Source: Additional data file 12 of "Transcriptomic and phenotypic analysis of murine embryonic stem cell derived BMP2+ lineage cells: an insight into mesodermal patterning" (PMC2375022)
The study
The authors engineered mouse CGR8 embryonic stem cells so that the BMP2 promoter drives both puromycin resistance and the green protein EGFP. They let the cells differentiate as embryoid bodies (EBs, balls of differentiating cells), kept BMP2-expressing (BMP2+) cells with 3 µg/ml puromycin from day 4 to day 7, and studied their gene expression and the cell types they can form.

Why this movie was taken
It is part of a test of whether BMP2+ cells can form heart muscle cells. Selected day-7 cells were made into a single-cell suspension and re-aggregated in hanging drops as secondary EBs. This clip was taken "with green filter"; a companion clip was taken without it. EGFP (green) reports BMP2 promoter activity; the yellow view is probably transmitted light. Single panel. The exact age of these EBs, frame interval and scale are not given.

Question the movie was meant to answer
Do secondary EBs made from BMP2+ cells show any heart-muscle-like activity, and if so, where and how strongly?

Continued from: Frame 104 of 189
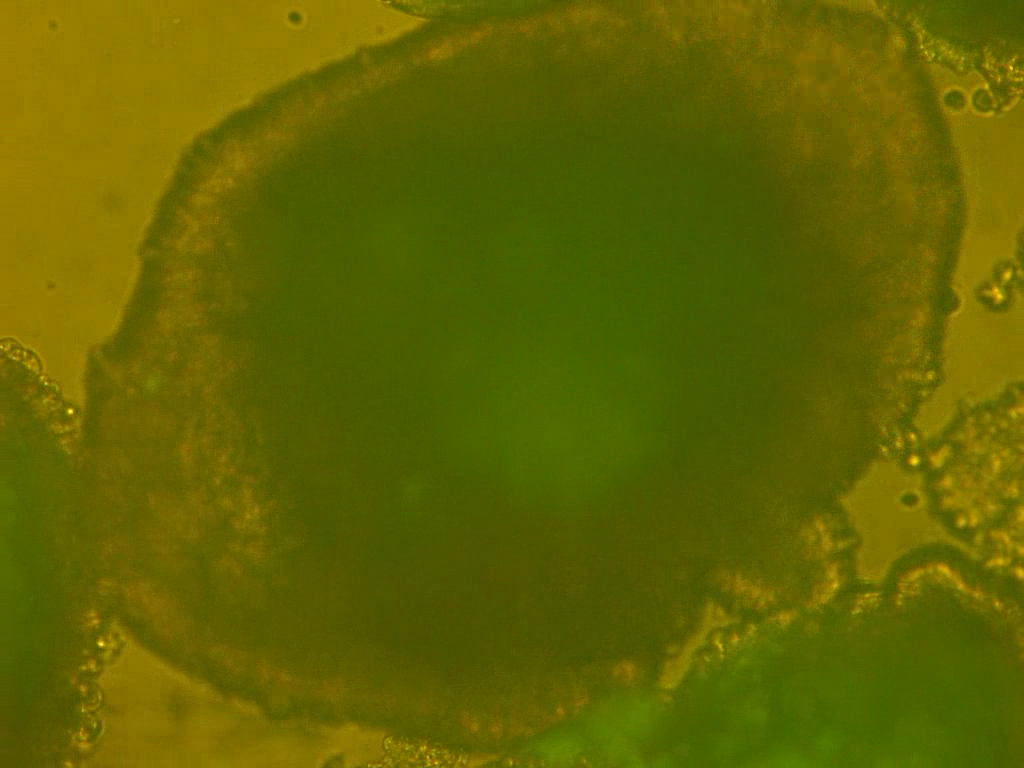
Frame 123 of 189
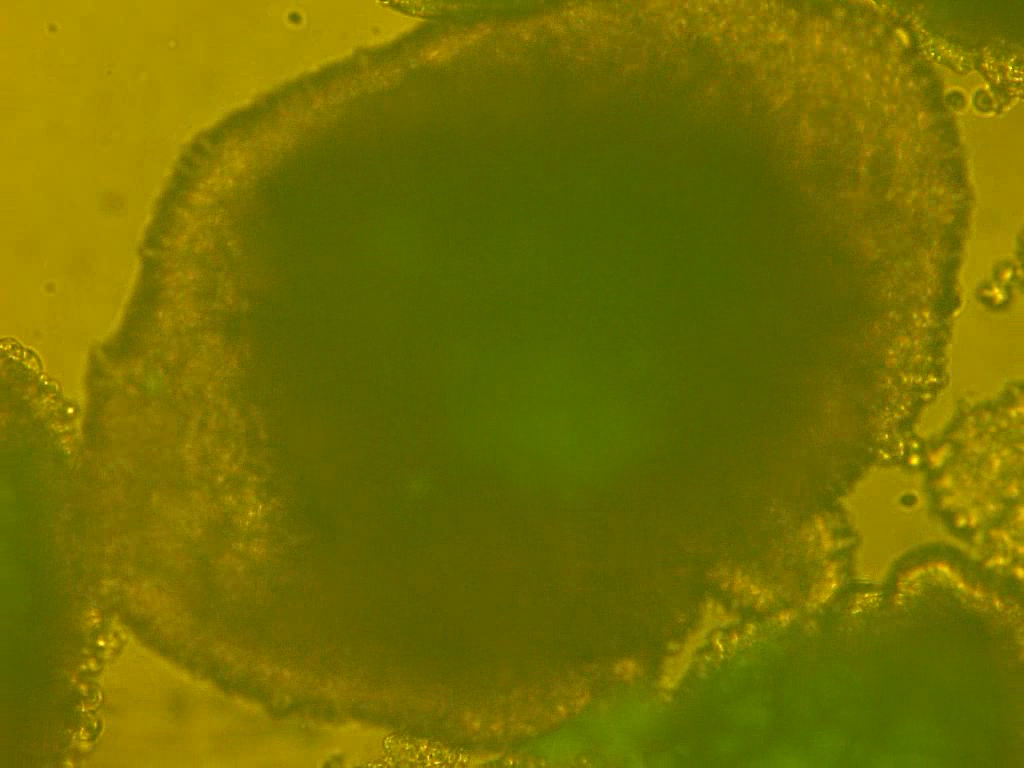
The embryoid body keeps beating, with one contraction every three frames. The active flank is drawn in at 104, 107, 110, 113, 116, 119 and 122 and recovers in the two frames between each pair, when its grainy cells are resolved and the rounded rim cell merges into its edge; 117, 120 and 123 all fall in that recovered phase. These are separate beats, not one sustained contraction. Their depth stays similar, and such repeatability fits cardiomyocytes coupled to a stable pacemaker, although a faster rhythm sampled stroboscopically cannot be ruled out from motion alone.

The opposite flank is drawn toward the core at 106, 109 and so on to 121, always one frame before the active flank, so the delay between the two regions is as stable as the beat itself.

A weak EGFP spot within the core sits slightly nearer the active flank in the relaxed views and is pushed away from it in each pull, so the movement reaches inward. The deep EGFP domain is essentially unchanged; its fading contrast again follows brighter transmitted light.

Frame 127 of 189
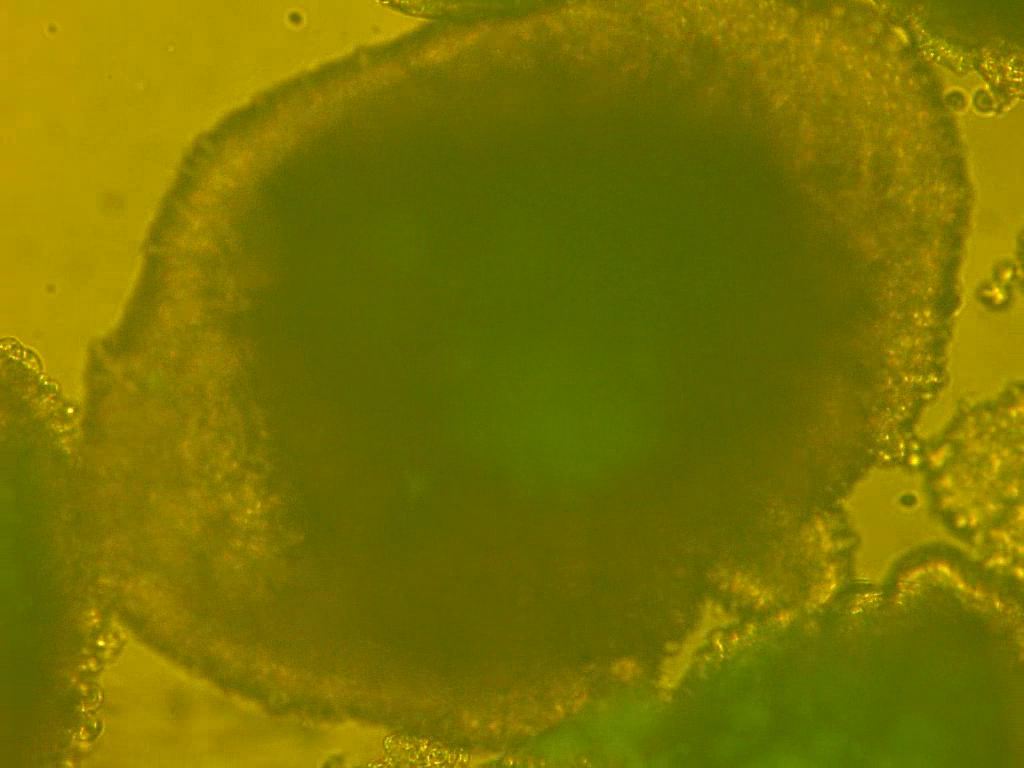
The embryoid body completes one clear beat, contracting and recovering while loose cells outside hold position. Its active flank stays relaxed through 124, is pulled inward at 125 with its grainy cells blurred, recoils almost fully by 126 and remains relaxed at 127. Most of the recovery thus takes a single frame step, so the contraction is brief, as expected for synchronised cardiomyocytes whose calcium transient rises and is cleared quickly. The rounded cell protrudes from the rim only at 125, again as tissue retracts behind it.

The opposite flank is drawn toward the core at 124 and again at 127, so the active side's two resting frames are not alike: at 126 both flanks are slack, and at 127 the opposite one has already begun the next cycle.

The pull at 125 continues the three-frame series running since 104, with no measurable drift, so the pacemaker is steady in this stretch.

The deep EGFP domain shows no beat-linked brightening, so BMP2 reporter expression remains distinct from the contraction rhythm.

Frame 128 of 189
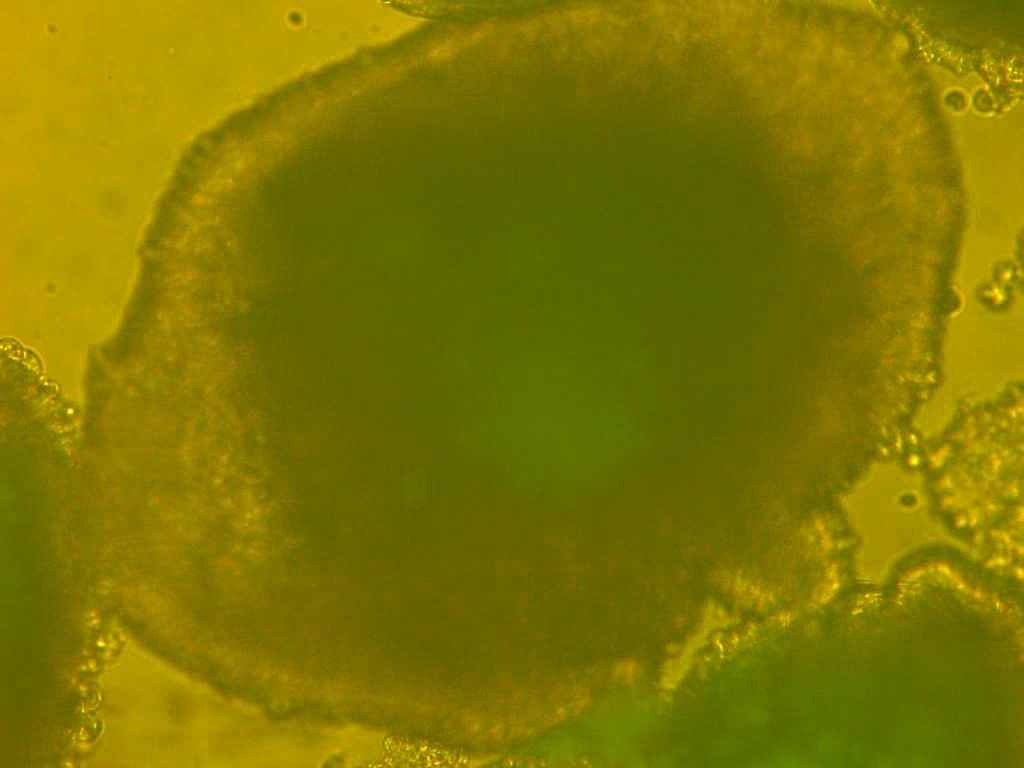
The embryoid body fires its next beat on schedule. The active flank, relaxed at 127, is pulled inward by 128, three frames after the pull at 125. This extends the 104-to-125 series and supports a steady pacemaker driving coupled cardiomyocytes, although beats between frames could still be missed. The shortening again fits within one frame step, consistent with rapid, synchronised calcium release.

The pull spans a long arc of that flank, and the arc shortens along its own length: its upper part moves down and its lower part moves up, toward the middle. Its grainy cells blur together and the rim flattens, while the rounded cell is left protruding and the loose cells outside stay put. Shortening along the arc suggests many contractile cells within or just beneath this flank acting together, rather than a distant pull.

The opposite flank, drawn in at 127, swings back outward in the same step, by nearly as much as the active flank moves in. Its release is probably part elastic recoil and part displacement by the active side's pull.

The deep EGFP domain does not brighten, so it still does not identify the contracting cells.

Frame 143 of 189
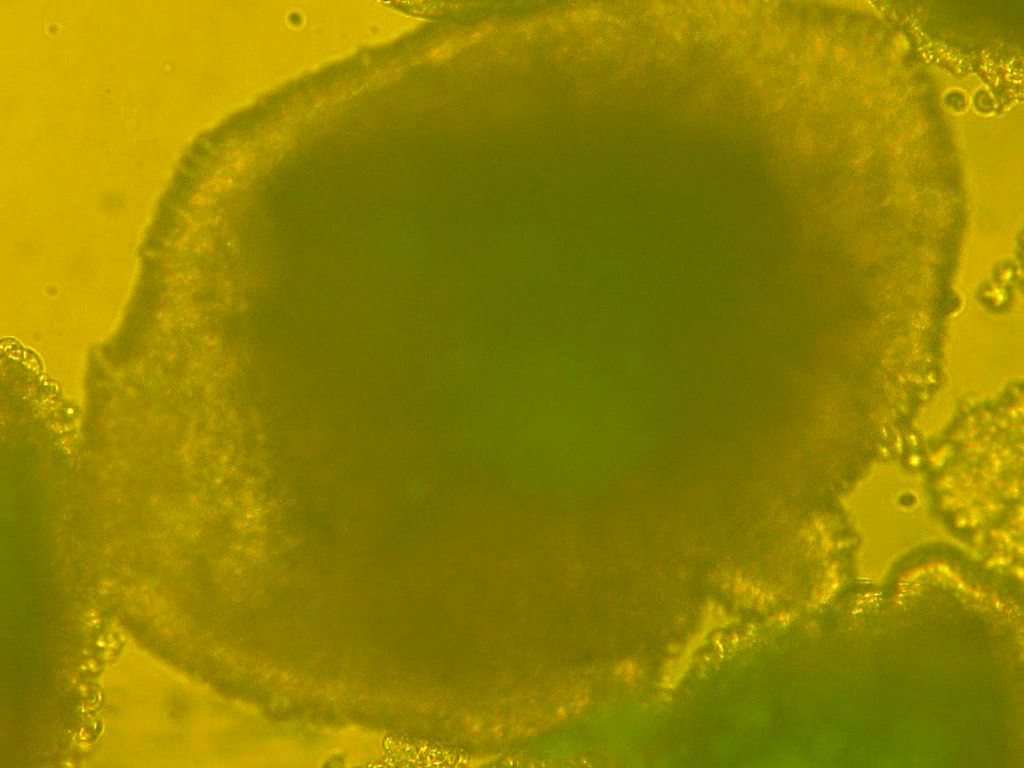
The embryoid body is contracting again at 143, and its pacing remains regular. The active flank is drawn in at 128, 131, 134, 137, 140 and 143, and sits relaxed with its grainy cells resolved in the frames between, including 133, 135, 138 and 141. There is no pause, as expected if a stable pacemaker drives coupled cardiomyocytes. The opposite flank continues to be drawn in one frame ahead of each of these pulls.

The pull at 143 is as large as that at 128 overall. Its inward part is slightly smaller and the rounded rim cell protrudes less, but the tissue moves slightly more along the rim, so the beat is not clearly weaker; it may be sampled at a slightly different moment of its stroke.

The deep EGFP domain keeps its shape through both phases, its fading contrast again following brighter transmitted light, so nothing suggests a change in BMP2 promoter activity.

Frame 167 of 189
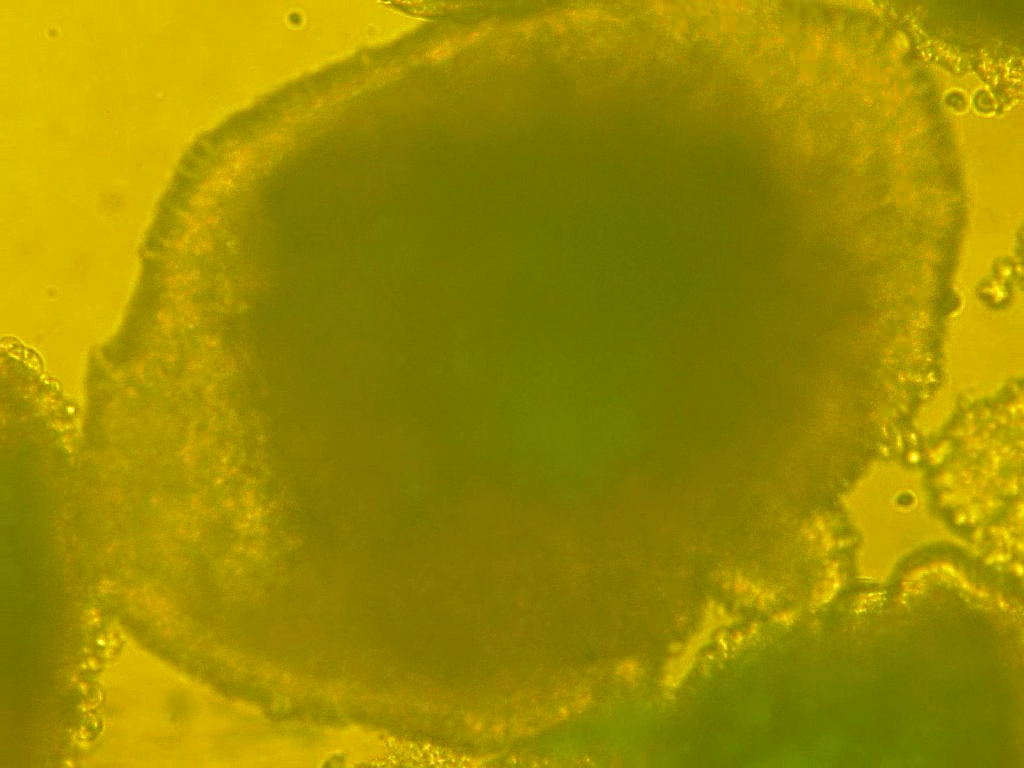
The embryoid body is still beating, and its pacing holds steady to the end of this interval. The active flank is drawn in at 143, 146, 149, 152, 155, 158, 161, 164 and 167, with recovery between each, including 147, 151, 159 and 163. All fall on the three-frame series running since 104, and the opposite flank keeps its one-frame lead.

The softer grain at 159 is not a pull, because the detached cells blur equally and the rim stays outward. From about 158 the loose cell cluster and debris beside the active flank also begin a slow, one-way creep, which does not follow the beat; a disturbance of the dish or medium is a likely cause, and the body's own rhythm is not interrupted by it.

The pulls reach similar depths, with the rounded rim cell protruding each time, so there is no clear sign of fatigue or arrest. This fits coupled cardiomyocytes that keep cycling calcium reliably.

The deep EGFP domain keeps its place and shape apart from any small beat-linked shift, so the reporter still does not identify the contracting cells.

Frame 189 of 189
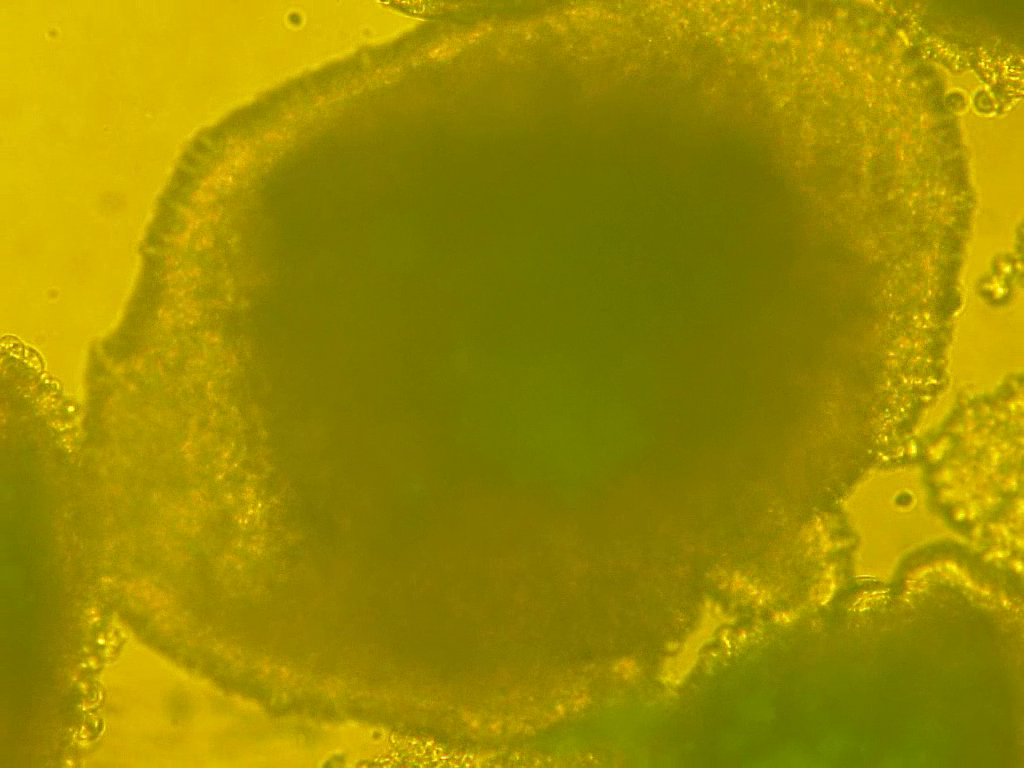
The embryoid body beats to the end of the movie and finishes relaxed. Its active flank is drawn in at 170, 173, 176, 179, 182, 185 and 188, with its grain smeared and the rounded rim cell protruding, and is recoiled with cells resolved at 171, 174 and 189. The pulls stay on the same three-frame series and keep the same overall size, so there is no sign of fatigue. At 178 the active flank is nearly relaxed and the opposite flank is drawn in, the usual step one frame before the active pull at 179. The loose cells beside the flank go on creeping slowly in one direction, without any beat.

Overall, this aggregate shows strong, regular contraction in two regions that move in turn, the opposite flank first and the active flank about a third of a cycle later, as expected if descendants of BMP2+ cells formed coupled cardiomyocytes; no sarcomere or calcium marker confirms that identity. The deep EGFP domain remains stable and apart from both moving margins, so contraction does not require visible reporter there, although deeper force-generating cells could still carry it.

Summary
The secondary embryoid body is a cohesive aggregate of BMP2+-derived cells that beats from start to finish, about 64 times in 189 frames, or once every 2.95 frames on average. The flank facing the loose cells is pulled in (for example at 25, 28, 31, 104, 125, 128, 143, 167 and 185) by a little under 1% of the body's width, and recoils within one to two frames. The opposite flank is also drawn in, about one frame before each of these pulls (27, 30, 33, 124, 127). Beating does not stop when transmitted light is low, from about 33 to 54: EGFP-positive spots on both sides keep the same rhythm. Static debris and neighbouring bodies do not share the motion; the slow creep of loose cells after 158 is one-way. Such motion fits coupled cardiomyocytes: pacemaker cells depolarise, gap junctions spread excitation, calcium drives sarcomere shortening, and calcium removal and elastic tissue restore shape. These steps are known from other work and not seen here. EGFP keeps a stable pattern: a diffuse core, a deep domain and scattered spots. It stands out at 32 because transmitted light dims, not because the promoter switches on.

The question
The movie answers the question partly. It clearly shows heart-muscle-like activity: repeated, reversible contraction, strongest along the flank facing the loose cells, where a long arc shortens along its own length, with a smaller, earlier movement of the opposite flank. Frames 25–32, 124–128 and 182–189 show it best. The rhythm is nearly constant from 104 to the end, with no weakening. The companion clip without the filter, apparently of the same body, samples each beat about 20 times and shows one pull per beat on each side in the same order, with a rest between, so hidden extra beats are unlikely. Force, absolute rate and depth of the contracting cells cannot be measured. Contraction supports cardiac potential in BMP2+-derived cells without proving cardiomyocyte identity. EGFP does not identify the beating cells, as the brighter domain lies deep, away from the moving margins. One aggregate, without an unselected control, cannot show frequency or enrichment.

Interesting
1. The two flanks move in sequence with a fixed delay of about a third of a cycle (27–28, 33–34, 127–128). When the opposite flank is drawn in, the active flank and deep domain are nearly still, so it is not being dragged by them. Two cardiomyocyte patches may be linked by slow conduction; beating clusters brought into contact are known to settle on one shared interval (PMC8178324). One deep muscle mass that shifts tissue from side to side is an alternative. The sequence is quite certain, its cause a guess. Calcium or voltage mapping, connexin 43 staining and gap-junction blockade would separate these.

2. The reporter-bright domain does not coincide with the beating margins (32, 128); it only shifts slightly with each pull of the active flank. Contracting cells may have lowered BMP2 promoter activity, or a BMP2-producing core may signal to them. The separation is moderately certain in projection; its meaning is a guess. Optical sections with EGFP, cardiac troponin T and calcium imaging would test it.

3. EGFP differs between bodies and among spots, although all derive from selected cells; the body below is brighter, yet its spots barely move. Descendants may diverge in BMP2 expression after selection ends. Confidence is moderate, because thickness and focus matter. Sorting EGFP-high and EGFP-low cells, re-aggregating them separately and scoring beating would test whether persistent BMP2 expression favours or opposes cardiac maturation.

